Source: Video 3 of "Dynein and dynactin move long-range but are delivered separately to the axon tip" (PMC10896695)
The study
The authors turn human stem cells into excitatory cortical neurons by inducing NGN2, grow them in microfluidic devices that isolate axons from cell bodies and dendrites, and image endogenously tagged dynein and its partner proteins to ask how they travel along the axon.

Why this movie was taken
It examines dynein in living axons 21–23 days after induction. Both copies of the dynein heavy chain gene carry a HaloTag (Halo-DYNC1H1). The dye JFX 554 (200 nM, close to saturating) was added only to the axonal compartment; imaging was in the microfluidic grooves near the somatodendritic compartment, by HILO illumination. Single panel, shown with inverted contrast: dark means dye-labelled dynein. Coloured lines are tracks of spots followed manually in TrackMate, not a second marker. Imaged at 2 frames per second (30 ms exposure), 241 frames, about 2 min. No scale bar or clock is visible; which end faces the cell bodies is not labelled.

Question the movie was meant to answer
Do labelled dynein spots move in this part of the axon, and if so, in which direction, how far, how fast and how continuously?

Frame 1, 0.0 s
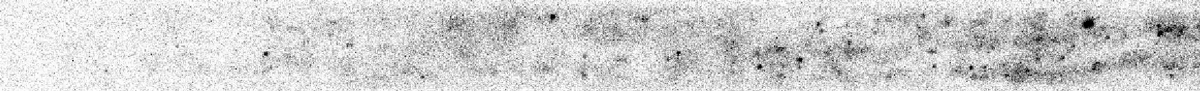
The system is a set of living human axons running through a narrow groove near their cell bodies. Axonal microtubules are known from other work to lie mostly with plus ends outward, so dynein, which walks toward minus ends, hauls endosomes, autophagosomes and other cargo back to the soma. To move processively it generally needs dynactin and an activating adaptor. Dynein itself must first be delivered outward, by kinesin-driven and slow transport.

Because dye was given only to the axonal compartment, labelled dynein here has most likely come from farther out, unless some dye crept up the groove. The experiment therefore asks whether individual dyneins make the long trip home, or hand cargo over to others after short runs.

At this moment dynein exists in two forms: discrete puncta scattered along the groove, and a diffuse haze that is probably soluble or unresolved dynein in several overlapping axons. Most puncta are small and faint, while a few are much stronger and could be cargoes carrying several motors, since each dimer holds only two tags. Labelled dynein is denser toward one end, perhaps the dye-exposed side, though uneven illumination or focus could do the same. One frame cannot separate moving, paused and anchored dynein.

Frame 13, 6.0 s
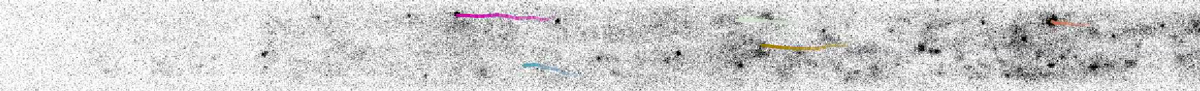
Some dynein is now in processive transport: five followed spots all travel the same way, away from the end where labelled dynein is denser. If that end is the dye-exposed side, this is retrograde travel toward the soma, as minus-end-directed motors should do on plus-end-out microtubules. The common direction also argues against diffusion, although these spots were chosen for tracking.

Their continuity differs. Three move steadily throughout, two of them at closely matched speeds, probably as dynein–dynactin–adaptor complexes pulling cargo. One weak spot runs for about 3 s, then nearly stalls. The strongest spot, possibly a cargo with many motors, also advances for about 3 s and then creeps. Roadblocks, opposing kinesins or brief loss of motor engagement could each cause such pauses.

Other dynein stays put: at least two puncta hold position for all 6 s, so they may be anchored to microtubules, membrane or stalled cargo. Moving and stationary pools therefore coexist.

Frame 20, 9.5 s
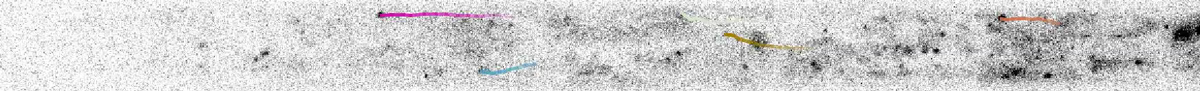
All five followed dynein spots keep travelling the same way, which strengthens the case for sustained directed transport. The leading one is still the fastest, though its pace varies from second to second; a slower neighbour is steadier, while one that had kept up now slows. The strongest spot and the weak, stalled one move on again in their original direction, the strongest quickest between about 7 and 9 s and the weak one just after 6 s. Their earlier stalls were therefore pauses, probably brief obstacles or opposing motors, rather than the end of the run.

Two much larger dynein-rich bodies come into view. One appears mid-groove by about 8 s and makes no net progress yet. From about 8.5 s an intense one enters from the dynein-dense end and advances the same way as the spots. Each may be a big organelle, such as an autophagosome or endolysosome, carrying many dyneins, though accumulated dye could look the same.

Other puncta still hold position, while one untracked spot creeps slightly the opposite way from 7 to 9 s, too little to call anterograde transport.

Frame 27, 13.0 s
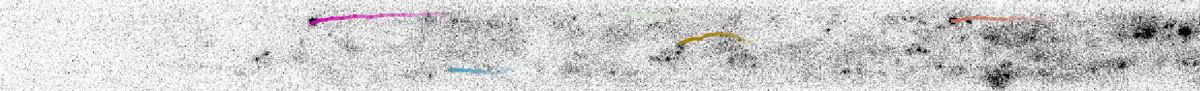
Retrograde-type transport of dynein continues, but each complex changes speed independently. The leading spot travels fast to about 11 s and then drops to roughly 60% of that pace. Another nearly doubles its speed after 11 s and reaches a punctum that had stayed put. The followed spot nearest the dynein-dense end barely moves until 10 s, runs to 12 s, then slows. Because these changes are not synchronous, they probably reflect local obstacles or changing motor engagement on each cargo rather than an axon-wide signal.

One faint spot's track ends near 12 s; bleaching, detachment or leaving the thin illuminated layer could explain this.

Several large dynein-rich bodies move the same way. The one that entered from the dense end becomes fainter, probably drifting out of focus, while a second intense one follows it in by about 11 s. From 11.5 s another large, round body appears in a different strip not far from the dense end, advances and dims. The mid-groove body, present since about 8 s, now starts in the shared direction after 10 s, becoming faint. All could be big dynein-carrying organelles passing through the illuminated layer.

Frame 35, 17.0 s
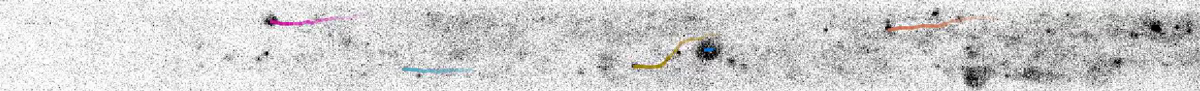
Dynein keeps moving in the same presumed retrograde direction, and no clear run the other way appears. Two followed spots keep fairly steady paces, though the leading one nearly stops around 15 s before resuming. The one nearest the dynein-dense end roughly doubles its speed after 15.5 s.

The spot that had met a stationary punctum passes it and leaves a punctum in place, so the two probably did not merge. It then shifts across the axon until about 15 s and runs straight again. It may have changed microtubules around an obstacle, or followed a bend in its track.

From about 14 s the large mid-groove body sharpens and advances at roughly half the pace of the smaller spots, so it has probably returned to the illuminated layer. It is separate from the large body nearer the dense end, which is still visible there, slows strongly and looks ring-like at 15 s. Dynein may coat a large organelle's surface, though defocus can also produce a ring.

An untracked spot also runs the shared way from 13.5 s, then slows. It could be the one whose track ended near 12 s, which would argue against bleaching or detachment. The paired puncta ahead stay in place.

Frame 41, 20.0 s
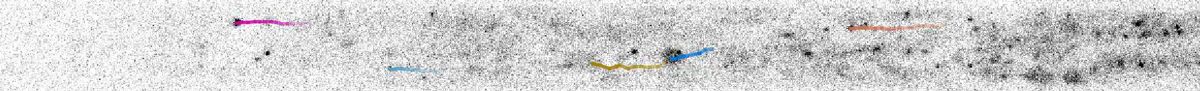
Dynein is hauling cargo of very different sizes in the same presumed retrograde direction. The large, round dynein-rich body now covers nearly as much ground as the small spots, so its slower pace earlier was not a fixed limit of its size. It advances in steps, nearly pausing at 17.5–18 s and 18.5–19 s, and dims then recovers, probably by shifting through the illuminated layer. It passes over the stationary punctum that the smaller spot met earlier without dragging it along. That dynein is probably anchored firmly or on a different track, possibly in another axon.

Three small followed spots run almost evenly, consistent with sustained motor engagement. The fourth makes only about a third of their progress and nearly stops by 20 s, again showing independent control of each complex.

An untracked spot also travels the shared way but slows, and another appears ahead of the large body at about 19 s and creeps that way. It may have entered focus or newly bound a track. The paired puncta remain in place.

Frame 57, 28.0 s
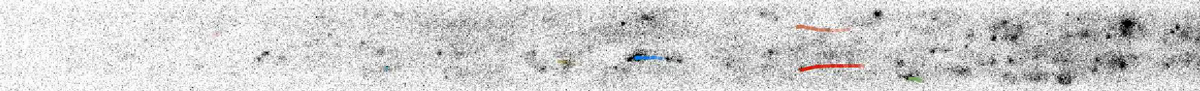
Dynein transport continues in the shared, presumed retrograde direction, and several runs end in stalls as others begin. Three followed spots slow and stop advancing between about 21 and 24 s, the leading one just after angling across the axon. Its dynein is no longer visible, so detachment, bleaching or loss from the illuminated layer could explain that end. At another track's end a strong dynein spot stays in place to 28 s, so this run ended in a stall rather than detachment. At the third a faint spot is seen only on and off, so a pause there is likely but less certain.

The spot nearest the dynein-dense end barely moves until 22.5 s, then resumes steadily, another pause rather than a finished run. A newly followed spot sets off at about 24 s and is fastest after 26.5 s, while another, followed from about 26 s, only creeps.

The large mid-groove body advances haltingly and looks more compact by 24–26.5 s, probably through a focus change. Nearer the dense end, another diffuse body moves the same way and looks ring-like at 28 s.

One of the paired puncta stays fixed; its partner fades after about 22 s and is only intermittently visible, so it may have bleached, unbound or shifted out of focus. No sustained opposite run is evident.

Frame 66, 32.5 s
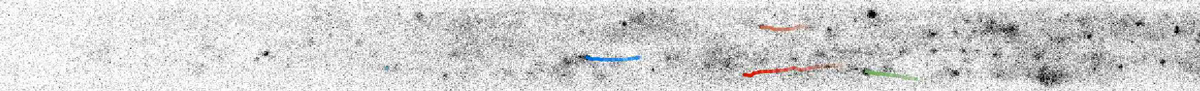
Dynein keeps driving cargo in the shared, presumed retrograde direction, and pauses and restarts dominate. All four moving followed spots advance, but out of step. The farthest travelled crawls until about 29 s and then runs evenly. Another runs fast until about 30 s, then drops to roughly two-thirds of that speed. A third stalls from 29 to 30 s and resumes. The spot that only crept before 28 s now runs properly, then slows a little after 31 s.

Nearer the dynein-dense end, an untracked punctum holds still until about 29 s, runs the same way until 31 s, then slows. A stationary punctum can therefore be a waiting motor, so the still pool is not all anchored. What releases it is unseen; adaptor-driven activation or loss of an opposing motor are possible.

Of two large bodies near the dense end, one, clearly ring-like by 28.5 s, stays put until about 30 s, shifts a short distance by 32 s and stops; the other, in a neighbouring strip, makes no net progress. The strong spot left where an earlier followed run ended still sits in place, so that stalled cargo now waits for the moving one behind it to catch up or pass. No sustained opposite run appears.

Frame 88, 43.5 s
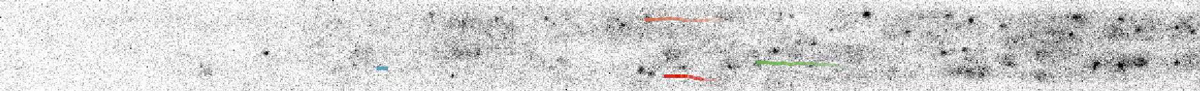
Most dynein still travels in the presumed retrograde direction, but one punctum now makes a sustained run the other way. It is untracked, sits mid-groove and moves along one straight line at an almost constant slow pace from about 33 s to 43.5 s, covering nearly half the distance of the steadiest followed spot. Its directness argues against diffusion. This is probably anterograde motion, perhaps kinesin carrying dynein or winning on a shared cargo; in other axons dynein is mostly delivered outward slowly, by brief contacts with kinesin-1 (PMC4893161).

The retrograde motors keep trading places between running and waiting. The followed spot nearest the dynein-dense end stops from about 33.5 to 37 s, then runs to 43.5 s. Its neighbour drops after 34.5 s to about half its earlier pace. A third advances throughout, fastest at 40–41.5 s. The farthest-travelled one passes the stalled strong spot and leaves it behind; its track ends by about 38 s, so detachment, bleaching or loss of focus remain open.

A fifth followed spot, whose run had halted at about 21 s, is seen on and off in place until about 41.5 s and then makes a short move the shared way. A wait of some 20 s need not end a run. Nearer the dense end, large bodies and a row of puncta come and go at 40–43.5 s, probably cargoes passing through the illuminated layer.

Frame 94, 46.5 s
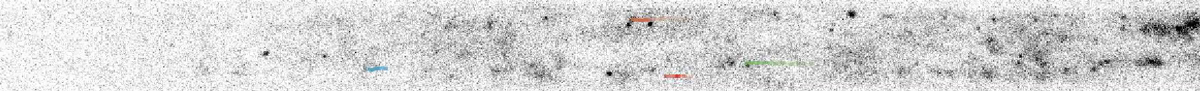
Dynein keeps driving cargo mainly in the presumed retrograde direction, while the stall-and-restart pattern redistributes motion among complexes. The followed spot nearest the dynein-dense end, which had been running fast, stops at about 44.5 s just behind a strong, nearly stationary punctum, so a local obstacle is plausible, though coincidence is possible. One neighbour makes no progress throughout. Another barely moves until 45 s and then resumes, and the formerly still spot farthest ahead creeps on in small steps. That supports its being a waiting motor rather than an anchored one.

The mid-groove punctum that has been moving the opposite way since about 33 s continues on the same line. Close by, another untracked punctum runs the shared way until about 46 s, then slows, so dynein moves in both directions within a short stretch of the groove, in one axon or in neighbouring ones. A strong punctum elsewhere creeps slowly in the shared direction.

At the dense end, one punctum closes on a nearly stationary one until they are unresolved by 45.5 s. A large dynein-rich mass follows by 46.5 s, probably cargo accumulating or coming into focus.

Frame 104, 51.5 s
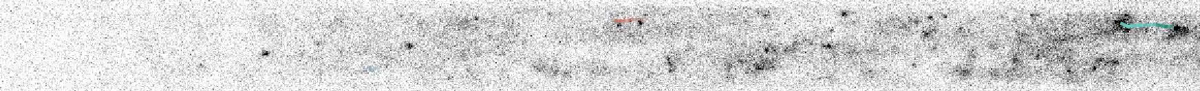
A large dynein-rich body near the dense end now travels in the presumed retrograde direction. It is probably one big cargo or a tight convoy carrying many dyneins, which makes static build-up at the previous moment's mass unlikely. It gathers by 47.5 s, advances slowly until about 49 s, surges until 50 s, then slows and becomes more diffuse. It leaves a punctum behind that barely moves, so neighbouring dynein was not firmly coupled to it. The surge could reflect more motors engaging or a local obstacle clearing.

Elsewhere, three followed tracks stop updating early on. A fourth slows and halts by about 49 s, just beside a strong punctum that itself only creeps. Pausing, detachment or loss of focus remain open.

Mid-groove, the untracked punctum that has moved the opposite way since about 33 s keeps its direction and slow pace, covering roughly a quarter to a third of the large body's distance. It dims at 49 s but reappears on the same line. A run this long and straight fits slow anterograde transport better than diffusion, although the motor responsible is not visible.

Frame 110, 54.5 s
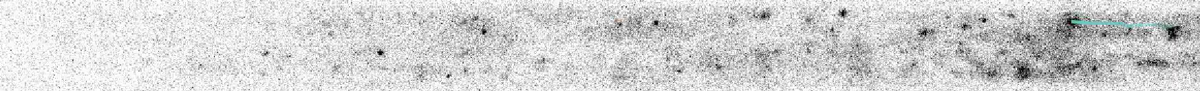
The large dynein-rich body near the dense end was only pausing, so its motors stayed competent after its earlier slowdown. It barely moves until about 52 s, then picks up again in the shared, presumed retrograde direction and is fastest by 54.5 s. Its trailing punctum stays behind, so the two remain uncoupled.

In another strip nearby, a second large, diffuse dynein-rich body stands out by 53 s and covers roughly one and a half times the tracked body's distance by 54.5 s. It is probably another big cargo, although its changing shape allows for several close ones. Large loads can evidently travel fast, so pausing probably reflects local track conditions or motor engagement more than size.

Small complexes show the same independence. One untracked punctum sits still until 52.5 s and then runs, while another, far from the dense end, creeps and then accelerates after 53.5 s. The punctum a little ahead of that second one holds position throughout, consistent with anchoring. A strong mid-groove punctum that had been creeping also comes to rest, which suggests a pause more than an anchor. The opposite-moving mid-groove punctum still advances, but now more slowly.

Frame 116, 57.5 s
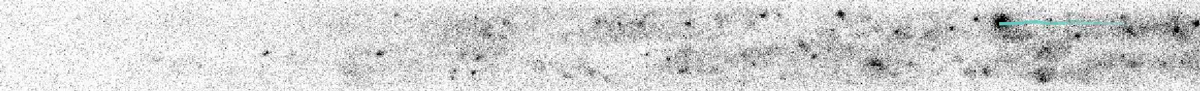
Dynein goes on hauling the large cargo in the presumed retrograde direction, while the long, slow opposite run mid-groove comes to an end. The large body advances unevenly, slowing around 55.5 s and nearly doubling its pace after 56.5 s as it becomes more compact. More engaged motors or a cleared obstacle could explain the speed-up. Its former trailing punctum stays in place.

The punctum that had moved the opposite way since about 33 s comes to rest at about 55–56 s and then holds position. In another strip, a second punctum makes a quicker opposite move from about 55 to 57 s, covering nearly half the large body's distance; it had wandered both ways just before, so this may be only one half of a back-and-forth excursion. Either event could reflect kinesin carrying dynein passively or winning on a shared cargo: in vitro, vesicles carrying both motor types reverse without any regulator (PMC10662051). If their dye was acquired distally, these dyneins must have reversed after arriving.

Far from the dense end, the punctum that had accelerated stops by 55 s and slips back slightly. The second large body loses its identity among changing diffuse patches.

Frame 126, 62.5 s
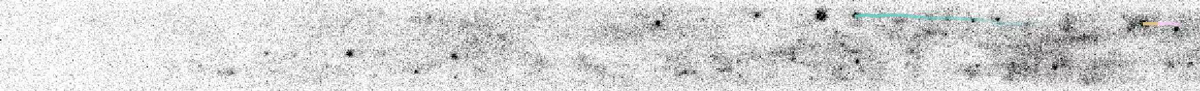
Dynein keeps hauling cargo in the presumed retrograde direction, and waiting complexes restart. The followed dynein moves evenly until about 60 s, then slows to roughly two-thirds of that pace without stopping. It is only a compact punctum by 58.5 s, so the large body seen at 57.5 s has separated from it, dimmed or left the illuminated layer; the track may have followed a small complex overlapping that body.

Just ahead, the strong mid-groove punctum that had come to rest holds still until about 61 s, then moves off the shared way and looks larger by 62.5 s. It was therefore paused, not anchored. Its release as the followed spot approaches could be coincidence, since the two have not met.

The punctum that had jumped the opposite way by 57 s turns round and works its way back in the shared direction by about 62 s, so its excursion gives no net outward transport. Opposing motors on one cargo would explain such reversals, but tethered diffusion is also possible.

Far from the dense end, one punctum resumes its run, then stops from 60 s, while the one ahead stays put. At the dense end, newly followed spots set off from a dynein-rich cluster after about 61 s.

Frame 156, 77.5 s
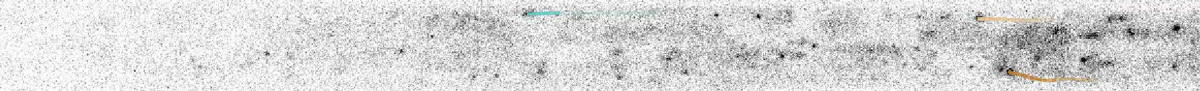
Dynein keeps carrying cargo in the presumed retrograde direction, and one complex now overtakes other dynein. The mid-groove followed spot passes the strong punctum between 65 and 67.5 s. That punctum had restarted only briefly and stalls again without being dragged along, so the two are probably on separate microtubules or in separate axons. The followed spot runs fast to about 71.5 s, when it is lost to view. Its track then jumps ahead in one step to a place where no moving spot is seen until about 76.5–77 s, when a spot sets off from there. The track evidently bridges about 5 s of unseen movement. An unbroken run at its earlier pace would cover the same distance, so neither a burst of speed nor a pause can be read from it, and the identity across the gap is an assumption.

Near the dense end, one followed spot moves almost evenly throughout. A newly followed one, within a dynein-rich cluster at 75 s, advances while shifting across the axon, perhaps around an obstacle.

Far from the dense end, two puncta creep the shared way until 70 s, so the leading one, which I had read as staying put, was not permanently anchored. A third, farther ahead, remains fixed. No sustained opposite run appears.

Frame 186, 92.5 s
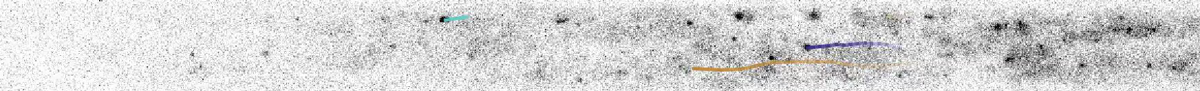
Dynein continues to carry cargo in the shared, presumed retrograde direction, and a slow complex turns into the fastest one here. The followed spot that shifted across the axon near the dense end advances slowly until about 85 s, then more than triples its average pace and overtakes a newly followed spot, which keeps almost constant speed from 82.5 s. Since the neighbour does not speed up, the change is probably local to that cargo: more engaged motors, a cleared obstacle or a move to another microtubule.

The previously even spot near the dense end is lost to view between about 79 and 84.5 s, and its track simply bridges that stretch, so it need not have stalled. It is followed again from about 85 to 87.5 s. Where the track ends, a strong dynein body goes on creeping the same way until about 91 s, so the track's end is not the end of the run.

The farthest-travelled spot runs until about 80.5 s, holds position from about 81 to 91 s, then restarts, so dynein can stay competent through a pause of nearly 10 s. It looks stronger while stalled, perhaps from focus or added dynein.

Far from the dense end, one punctum stays fixed throughout, consistent with anchoring. No clear opposite run appears.

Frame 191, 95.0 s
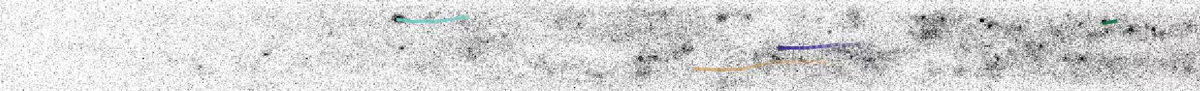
Dynein's restart after its long wait proves to be a sustained run in the presumed retrograde direction. The farthest-travelled complex advances nearly evenly throughout, covering more than one and a half times the distance of the mid-groove followed spot, which also keeps moving but slows by 95 s. A pause of over 7 s therefore did not leave this complex visibly impaired, which fits a temporary block or a tug-of-war better than lasting motor inactivation.

The fastest complex of the last note makes no further tracked progress, and no distinct punctum marks its track's end. An untracked spot just ahead, seen from about 93 s, moves the shared way; it could be the same complex, so its run may not have ended.

A strong mid-groove punctum creeps the shared way at about a third of the leading spot's pace, while another far from the dense end stays fixed, probably anchored. Near the dense end, a newly followed spot sets off by 95 s. No clear opposite run appears.

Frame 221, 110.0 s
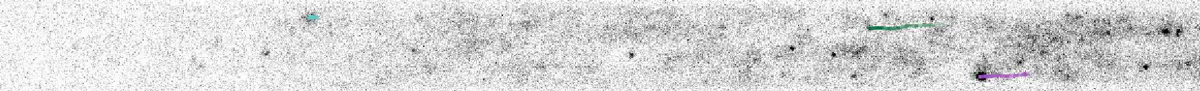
Dynein still carries cargo in the presumed retrograde direction, but two long-followed complexes have fallen into waits as two others run. The farthest-travelled complex runs until about 100 s, then holds position for 10 s while its signal weakens. It has restarted from a long wait before, so this need not be the end of its run, though detachment, bleaching or loss of focus could leave the same trace. The mid-groove complex stalls throughout and slips very slightly the other way, too little to call anterograde transport.

The complex that set off near the dense end travels farthest, alternating faster and slower stretches. At about 103–104 s it shifts sideways, passes a stationary dynein punctum and leaves it behind, probably by changing microtubules around an obstacle, although separate tracks would also fit. From 102.5 s a strong dynein-rich body advances at roughly 60% of its pace, pausing around 105–106.5 s.

Mid-groove, the untracked spot that had run ahead of the fastest track's end comes to rest soon after 96 s and waits there, so its stillness is a pause rather than an anchor. Far from the dense end, one punctum stays fixed. Near it, a faint punctum seems to drift slowly the opposite way to about 108 s and then turns back; it is lost at times, so its identity is uncertain, but it hints at another two-way complex.

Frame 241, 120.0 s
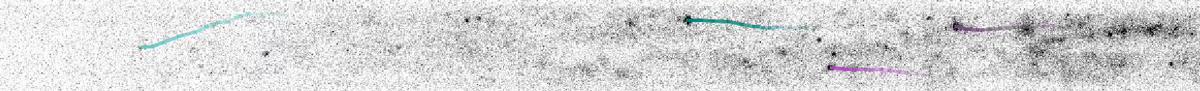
Dynein ends the recording still hauling cargo in the presumed retrograde direction, and the farthest-travelled complex restarts once more. It holds until about 111.5 s, a wait of over 11 s, then runs on, faster after 114 s, while crossing diagonally as if following a slanted microtubule. Its last stall was therefore a pause, not detachment.

A new complex leaves the paired dynein puncta near the dense end by 111.5 s, runs fast at first and slows after 116.5 s and again after 118.5 s. The complex ahead alternates faster and slower stretches, with part of its track bridging a moment when no spot is followed. The strong body moves steadily, slows after 116.5 s and is now a compact punctum, so it may have been several close cargoes, or changed focus.

The waiting mid-groove punctum sets off the shared way at about 113 s, accelerates by 114 s and is lost, after a wait of some 17 s: again a paused, competent motor. The faint two-way punctum returns to about where its opposite drift began by 113 s and then stays there. The one far from the dense end remains fixed to the end.

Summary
Dynein walks toward microtubule minus ends. In axons, whose microtubules are known to lie mostly plus-end out (PMC4893161), it therefore carries cargo toward the soma. Here, dynein labelled from the axonal side formed moving puncta, waiting puncta and a diffuse haze, densest toward the presumed distal end throughout.

All followed spots travelled away from that end, five of them by 6 s, out of step with one another. Large dynein-rich bodies moved the same way (9.5–20 s and 46.5–57.5 s), probably organelles or close convoys, sometimes as fast as small complexes. Runs alternated with stalls: some still puncta set off (about 29, 61 and 113 s), and moving spots passed others without dragging them (13–17 s, 65–67.5 s).

The farthest-travelled track crossed about 85% of the imaged groove between 49 and 120 s, despite waits of nearly 10 s and over 11 s, although it bridges about 5 s (72–77 s) when no spot is seen. Uneven progress is probably due to local obstacles, opposing motors or changing motor engagement, none of which is visible. A minority of untracked puncta moved the other way, one for over 20 s.

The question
The movie answers it largely. Labelled dynein moves mainly in one direction (tracks at 20, 46.5, 77.5 and 120 s). That direction is retrograde if the dense end faces the dye, which is likely but unlabelled. The companion movies support it: spots labelled retrograde run the same way across the frame, and anterograde ones run the other way, if the layout is kept. Runs can be long but are discontinuous, with pauses and restarts.

This movie has no scale bar. If it shares the scale of the companion movies that do, which similar spot sizes support, the longest track is roughly 110 µm, averaging about 1.6 µm/s with pauses included. Tracks chosen by hand do not give the moving fraction and omit opposite movers. Axon-side labelling suggests that dynein arrived from farther out, but no complex is followed along the whole axon, and exchange on a cargo would go unseen. Track ends may reflect bleaching or focus, and at least two tracks jump across stretches where nothing is visible.

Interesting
1. Dynein resumes after long waits. The farthest-travelled complex restarts at about 91 and 111.5 s, and another punctum runs in, waits from about 96 to 113 s and runs on, all in the original direction. The motor may stay engaged on a blocked cargo. Confidence in the pauses is fairly high, in the cause low. Test: image dynein with kinesin, cargo and microtubule markers, and acutely inhibit kinesin.

2. One dynein punctum far from the dense end stays in place from 0 to 120 s, while several others that looked fixed later move. It could be cortically or microtubule-anchored dynein, a stranded cargo, or dye stuck to the glass. Confidence that it is immobile is high, that it is anchored dynein low to moderate. Test: co-image dynactin, adaptors and organelles; image untagged axons given the same dye.

3. A mid-groove punctum moves the opposite way from about 33 to 55 s along one line, covering about 7% of the groove at roughly a fifth of the pace of running retrograde spots. Another jumps that way at 55–57 s and returns by 62 s. Dynein near the soma may be carried back outward slowly by kinesin, or share a cargo with it. Confidence is high for the slow movement, low for the mechanism. Test: track all spots without selection, with a polarity marker and kinesin-1 co-imaged, and label dynein on the somatic side.

